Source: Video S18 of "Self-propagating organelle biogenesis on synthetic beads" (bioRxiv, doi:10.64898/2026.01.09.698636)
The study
The authors inject 1 µm synthetic beads, coated with nanobodies that capture a chosen tagged centrosome protein, into living early (syncytial) Drosophila embryos, and compare the beads with the embryo's own centrosomes, which share the same cytoplasm.

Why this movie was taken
It compares beads carrying two forms of the centriole protein Asl. Anti-ALFA-nanobody beads were injected with mRNA encoding full-length Asl-WT-ALFA (left panel) or Asl-Δ738-851-ALFA, which lacks residues 738-851 (right panel). Embryos express Sas-6-NG (green, centriole marker) and Spd-2-mScarlet-I3 (labelled Spd-2-I3; magenta, marker of pericentriolar material, PCM); overlap looks white. Asl beads tend to clump, and beads can be weakly autofluorescent. Endogenous centrosomes are also present. Super-resolution imaging. Clock in min:s, 00:00 to 17:00, over 35 frames (about 30 s apart, inferred); 00:00 is about 30-60 min after injection. Scale bars 2 µm.

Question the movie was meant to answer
How do the two kinds of bead compare in where and when Spd-2 and Sas-6 signals appear on or near them, and does either signal change over time?

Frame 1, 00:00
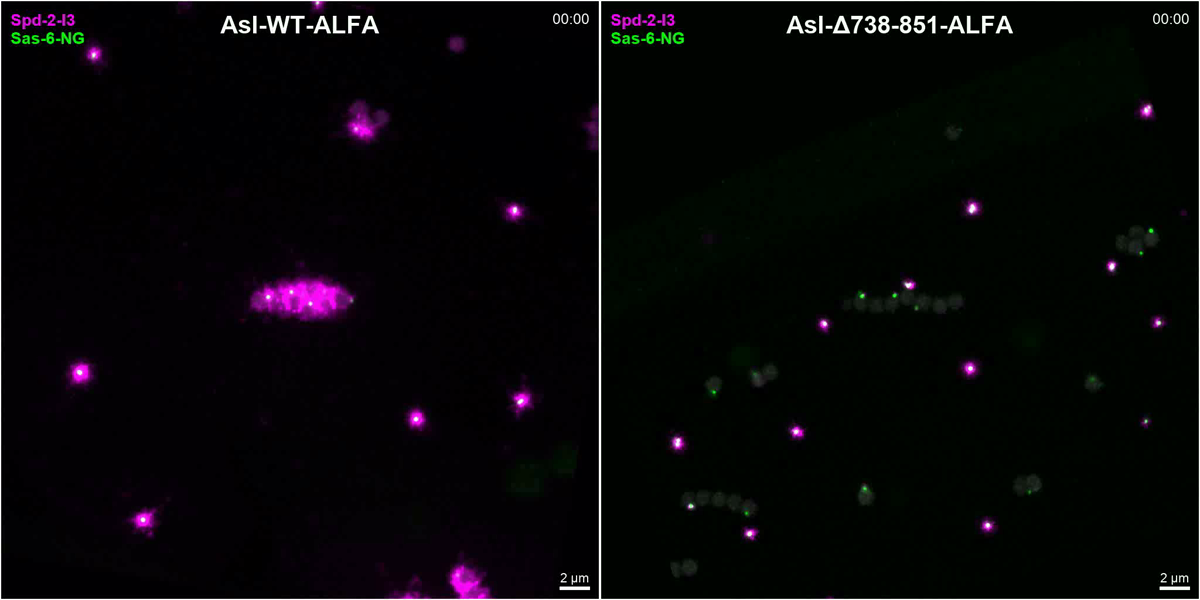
The embryo shares one cytoplasm among many nuclei and centrosomes, so the beads compete for the same protein pool. In a centrosome, Sas-6 builds the cartwheel of the centriole core, while Asl, around the centriole wall, is known from other work to bind Plk4, which drives Sas-6 assembly and duplication, and to help recruit Spd-2. Spd-2 then builds the PCM scaffold with Polo and Cnn. Putting Asl on a bead asks which of these jobs it can start away from a centriole, and whether residues 738-851 are needed for each.

The two jobs already look separable. WT Asl beads have gathered Spd-2: the central clump is wrapped in a dense, uneven coat, with a few compact Sas-6 foci within it or at its edge, although some beads in the upper cluster carry much less. The Δ738-851 beads show only a faint body, probably autofluorescence, and almost no Spd-2, yet many carry discrete Sas-6 foci at their surface. The few Spd-2-positive spots touching Δ beads may be endogenous centrosomes.

Endogenous centrosomes in both embryos have Sas-6 cores inside Spd-2 halos, so the mutant embryo can still build PCM. Their larger, spikier halos in the WT embryo could reflect cell-cycle stage. Whether the bead foci are assembled there or captured is not yet clear.

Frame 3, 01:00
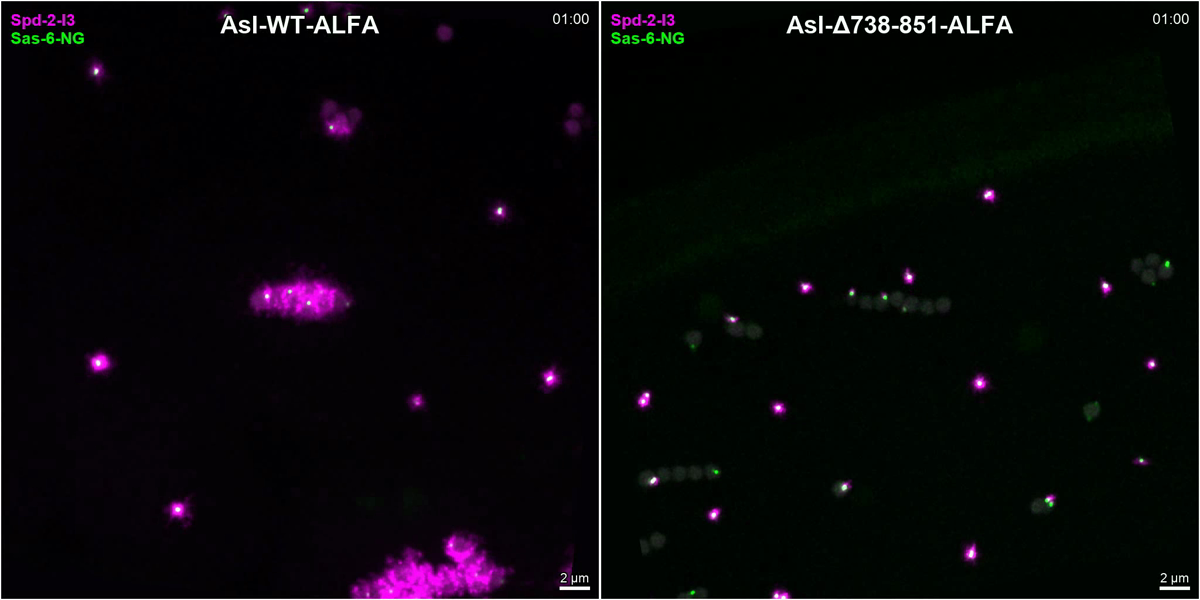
Over this minute the bead-bound Spd-2 patterns hold in both embryos. The WT clump keeps its dense, patchy Spd-2 coat and embedded Sas-6 foci, and a second, larger Spd-2-rich aggregate drifts into view. WT Asl therefore seems to sustain PCM-like recruitment, though beads in the upper cluster still carry far less.

The Δ738-851 bead bodies stay bare, but Spd-2 now accompanies Sas-6 at points on several of them: the end of the lower chain has a brighter, elongated focus, and an isolated bead and two small clusters show new mixed spots. Some Sas-6 structures at these beads may be starting to organise PCM locally, as centrioles do, even though the mutant Asl coat does not. Docking endogenous centrosomes or foci rotating into focus could look the same; the isolated bead's focus vanished for one frame before reappearing.

One free centrosome in the mutant embryo resolves into two Sas-6 cores, perhaps a centriole pair separating or simply turning.

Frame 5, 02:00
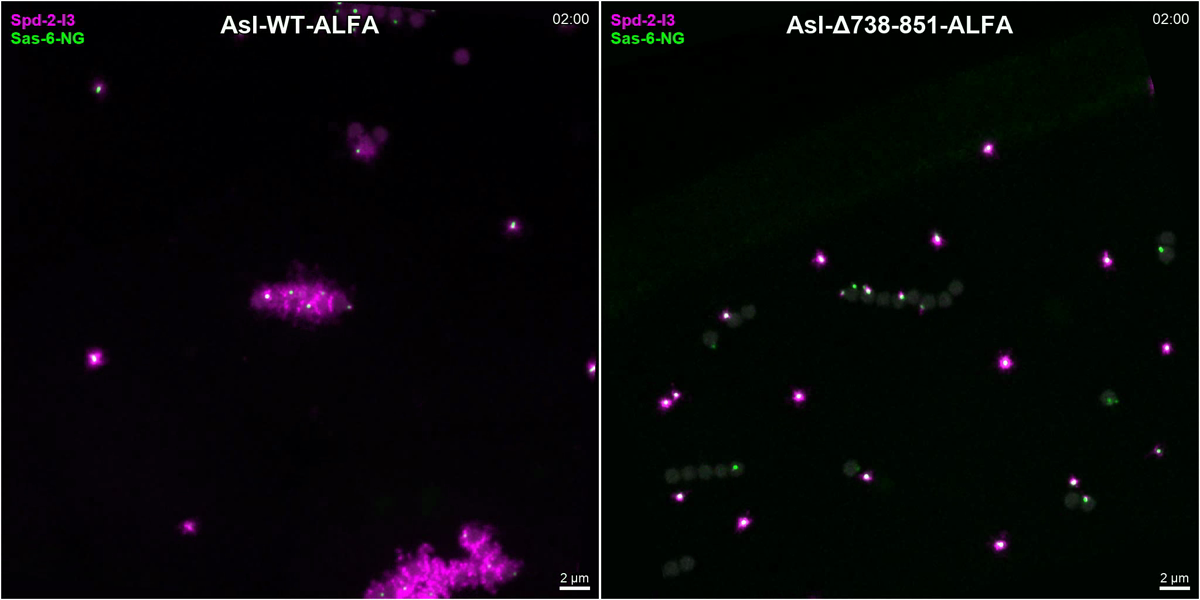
In the Δ738-851 embryo, several Spd-2-bearing centriolar structures part from their beads. The focus at one end of the lower chain moves clear within about 30 s and keeps its Sas-6 core and Spd-2 halo. Similar structures leave the isolated bead and a small cluster, where another Sas-6 focus stays behind. These leave from the same places where foci gained Spd-2 on the beads over the preceding minutes, which favours centrioles that formed on the beads, gathered PCM there and then detached. Endogenous centrosomes that had docked are not excluded. By contrast, the Sas-6-only focus at the chain's other end stays attached, and the upper chain still holds both Sas-6-only and mixed foci.

The free Sas-6 pair has also separated into two centrosomes with unequal Spd-2 halos, favouring true separation over turning.

WT beads keep their Spd-2 and embedded Sas-6, but the central clump's coat dims by about a fifth within the minute. Nearby centrosomes also carry smaller halos, so a shared, cell-cycle-driven loss of PCM probably reaches the beads as well as the centrioles.

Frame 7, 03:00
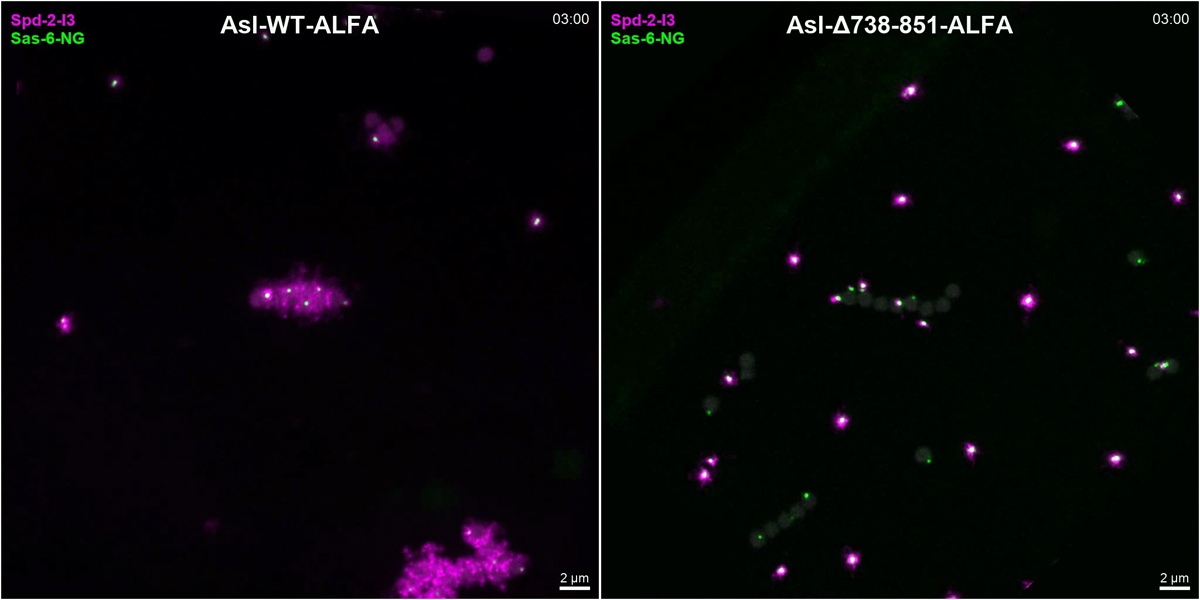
Across the Δ738-851 beads, Spd-2-bearing centrioles keep leaving while Sas-6-only foci stay. At the isolated bead, the centrosome moves farther off, exposing a compact, Spd-2-free Sas-6 focus that remains on the bead. One structure on the underside of the upper chain, almost free of Spd-2 two minutes earlier, gains Spd-2 and pulls clear, and another lifts off the top, leaving fainter Sas-6 behind; the centrosome beside the left-hand bead pair also separates. A Sas-6 focus now shows at the end of the lower chain where a centrosome left earlier. These foci could be young or incomplete centrioles templated by bead-bound Asl that gain Spd-2 only as they mature and detach. Departure of endogenous centrosomes, or turning of the beads, is not excluded. The chain's central and end mixed foci remain, so separation is not universal.

WT beads still hold Spd-2, although the central clump's coat dims by a further eighth, to about two-thirds of its starting brightness. Nearby centrosomes stay small too, and one has become elongated, perhaps as its centrioles separate.

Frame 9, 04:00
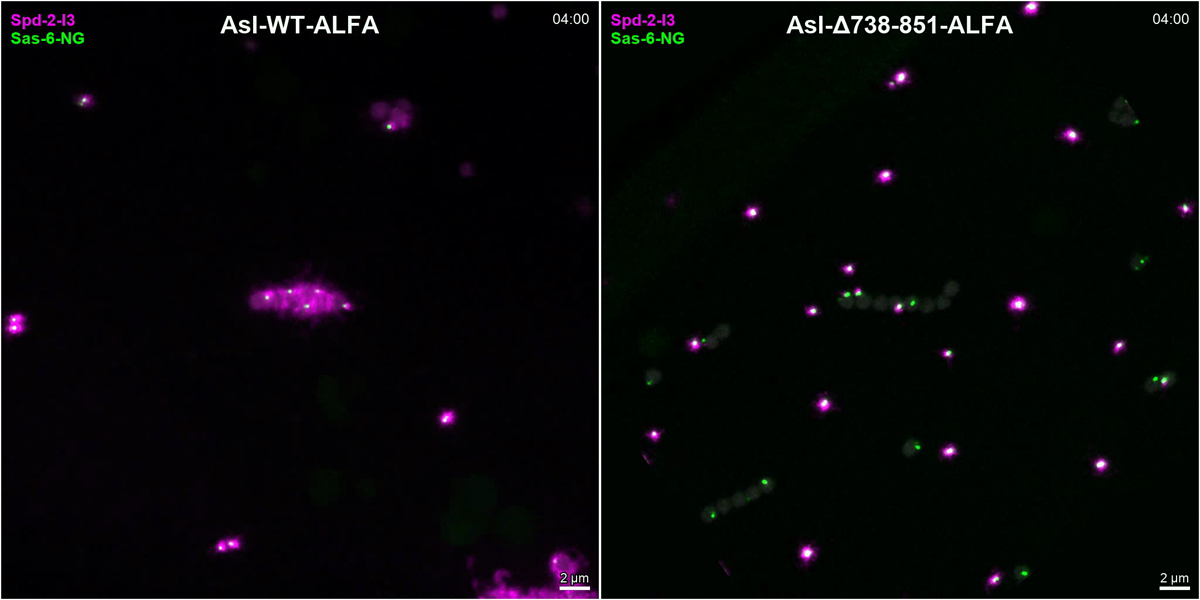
The Δ738-851 beads continue to shed Spd-2-bearing centrioles and keep Sas-6 foci. At one end of the upper chain, two mixed structures move off in different directions, leaving two Sas-6 foci on the beads. One of these now shows some Spd-2, which could be early PCM recruitment by a maturing centriole, although one frame is thin evidence. The structure below this chain also moves farther away, while the central mixed focus stays. Sas-6-only foci persist at both ends of the lower chain and on single beads, and the left-hand pair now reveals one beside its neighbouring centrosome. Repeated departures with Sas-6 left behind fit bead-templated centrioles being released, but endogenous centrosomes undocking remains possible.

In the WT embryo, the elongated centrosome resolves into two Sas-6 cores with their own Spd-2 halos, supporting centriole separation. At the same time the central clump's coat brightens again by about a fifth, so bead-bound Spd-2 seems to recover as the free centrioles part. The Sas-6 focus at the clump's tip gains a Spd-2 halo of its own that bulges outward; the other foci stay embedded. The larger aggregate is mostly drifting out of view, so its loss is not PCM disassembly.

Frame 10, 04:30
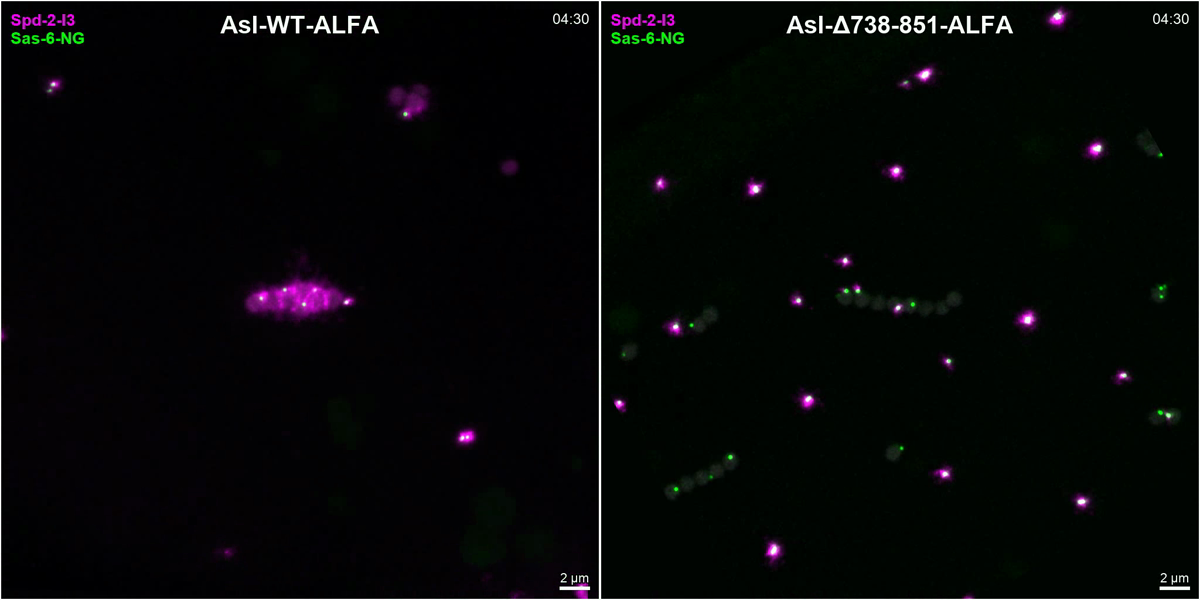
In the Δ738-851 embryo, the beads keep holding Sas-6 without building a Spd-2 coat, and single beads can carry several foci. The small bead near the edge of the field now shows two bright Sas-6 foci and a smaller third, where one focus dominated before, and a faint focus partway along the lower chain, already visible in the last minutes, brightens. New Sas-6 assembly is possible, but bead rotation is likelier over 30 s because faint signal was already present at these sites.

The Spd-2 on one focus at the upper chain's end persists, modestly strengthening the idea of local recruitment. Its nearly Spd-2-free neighbour and the central mixed focus also stay put, while previously released centrosomes move farther away. Elsewhere, a free centriole pair separates, its members keeping unequal Spd-2 halos.

The central WT clump retains its Spd-2 coat and embedded Sas-6 foci, but the centriole at its tip, now with its own Spd-2 halo, protrudes almost clear of the beads. A single WT bead carries Spd-2 but no visible Sas-6, suggesting that Asl can recruit Spd-2 without a detectable Sas-6 focus.

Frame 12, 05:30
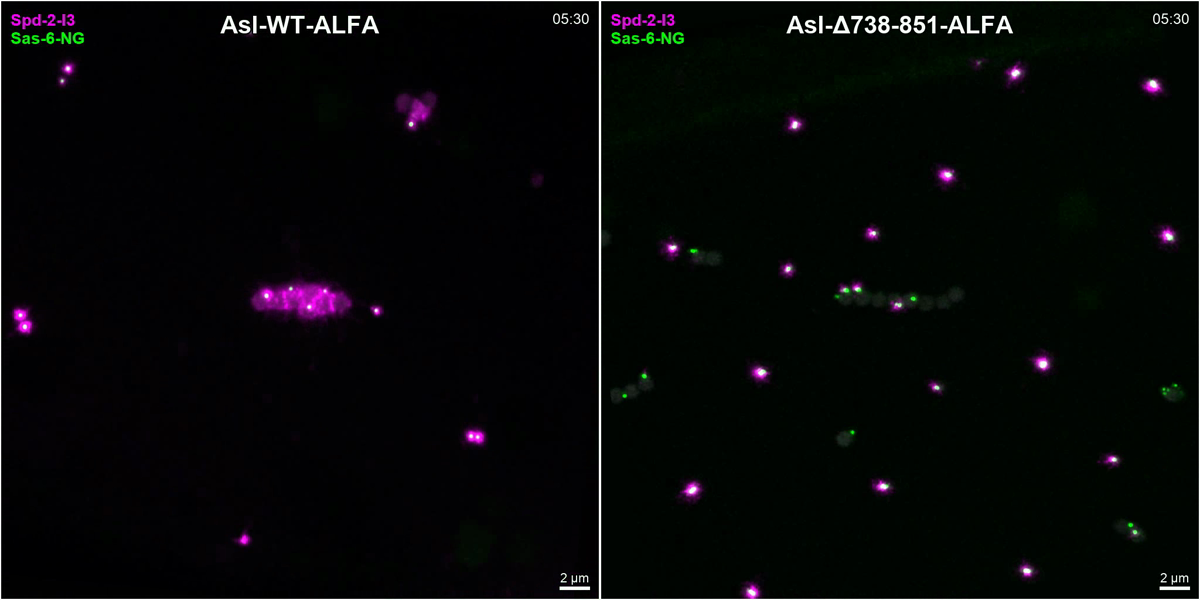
In the Δ738-851 embryo, centrioles still on the beads now seem to start gathering PCM. The two neighbouring foci at the upper chain's end stay put while the nearly Spd-2-free one gains a small halo over successive frames and its partner keeps one. Because neither visibly arrived from elsewhere, this strengthens the case for local Spd-2 recruitment by maturing centrioles, although focus could contribute. The bead surfaces remain bare, so the halo follows the centriole rather than the mutant Asl coat. A small Sas-6 focus becomes clearer beside them, close to where a mixed centriole left two minutes before, possibly new assembly at a vacated site. The other chain focus lacking Spd-2 stays that way, suggesting asynchronous maturation.

In the WT embryo, the centriole at the central clump's tip moves clear with its own Spd-2 halo, and a second one shifts to the outer edge of the upper bead cluster. Both could be bead-born or docked endogenous centrosomes. Release comes within about two minutes of the first free centriole pairs parting, and those pairs keep moving apart. The clump keeps its other Sas-6 foci, and its coat has brightened by about a quarter since 03:00.

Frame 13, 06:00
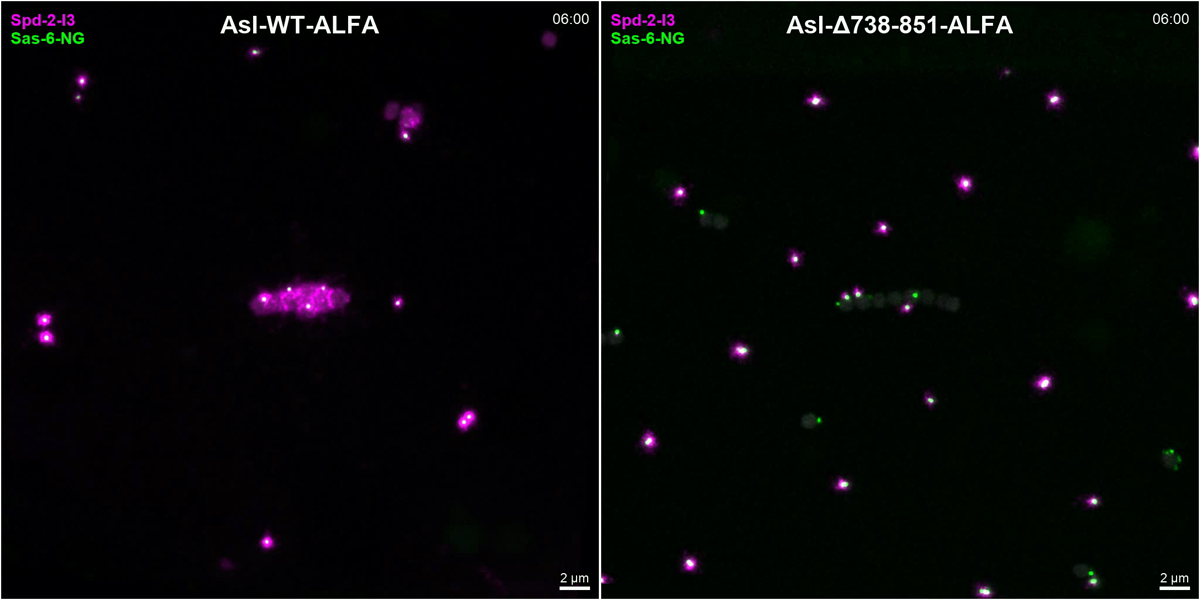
In the Δ738-851 embryo, the mixed centriole partway along the upper chain now seems to be working loose. At 05:30 it overlapped the beads and had a double Sas-6 core; now a single compact core with its own Spd-2 halo sits at the chain's outer edge. The neighbouring Sas-6 focus stays on its bead without Spd-2. Two foci so close together but differing in Spd-2 argue that PCM depends on each centriole's state, not on the surrounding Asl coat. Bending or rolling of the chain could mimic this small shift, and the lost second core may simply be out of focus. The paired foci at the chain's end remain attached with small halos.

In the WT embryo, the recently released centriole moves more than a micrometre farther from the clump, supporting true detachment. At the upper bead cluster, a second Spd-2-bearing centriole pulls off the beads, and a faint Sas-6 focus now shows on the bead it is leaving, as on the mutant beads. The clump keeps its Spd-2 coat and embedded Sas-6 foci, so losing a centriole does not disturb bead-bound Spd-2. One free centriole pair separates further.

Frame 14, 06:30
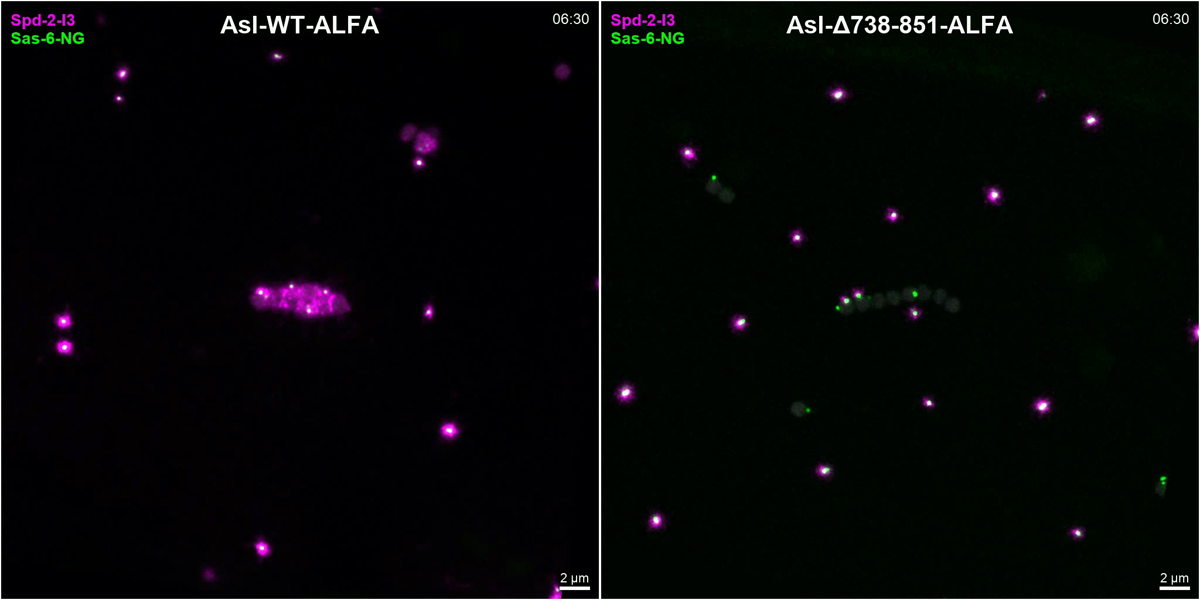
In the Δ738-851 embryo, the mixed centriole partway along the upper chain has now come off the beads. It lies roughly a micrometre from the Sas-6 focus that stays on its bead, with a gap between halo and chain, and keeps a compact Sas-6 core. The chain itself barely moves, so genuine detachment is now likelier than the bending or rolling I allowed for earlier. The focus left behind still lacks Spd-2, again linking PCM to the individual centriole rather than to the mutant Asl coat. Whether this centriole formed on the beads remains unproven. The paired foci at the chain's end keep their small halos, with no clear further gain.

In the WT embryo, the first released centriole travels about 2 µm farther, and the one at the upper cluster stands off its beads, where two Sas-6 foci remain. On the central clump, the bright focus at the end opposite the first release begins to resolve into two, the outer one nearer the edge. The clump's Spd-2 coat persists. Two free centriole pairs separate further. In another pair, the two cores now nearly overlap, probably through turning, so the spacing seen in one frame is a poor measure of separation.

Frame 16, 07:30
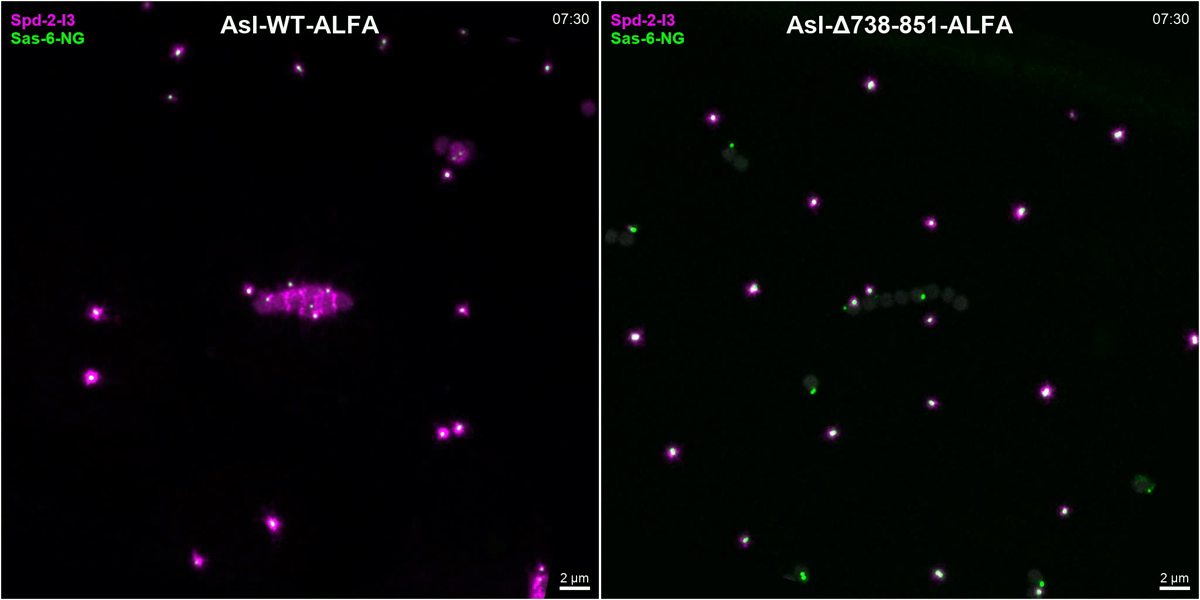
In both embryos, Spd-2-bearing centrioles come off beads and leave Sas-6 behind, so release does not depend on residues 738-851. At the end of the central WT clump, the focus that had begun to resolve into two now parts: by 07:30 the outer centriole sits just clear with its own Spd-2 halo, while a Sas-6 focus with much less local Spd-2 stays on the bead. At the clump's lower edge another focus resolves into an outer, Spd-2-rich centriole and an inner Sas-6 focus. Both resemble separation of a centriole pair, but docked endogenous centrosomes undocking would look similar. The WT coat persists, with its usual patchy variation.

On the Δ738-851 upper chain, one of the two end foci that had gained or kept small halos lifts off, while its partner stays with its halo. The centriole released earlier moves slightly farther away. Sas-6-only foci remain on beads, including clusters drifting into view, and the bead surfaces stay bare.

Free WT centrosomes also split or separate further, so bead-associated separation may follow the embryo's shared cell-cycle timing.

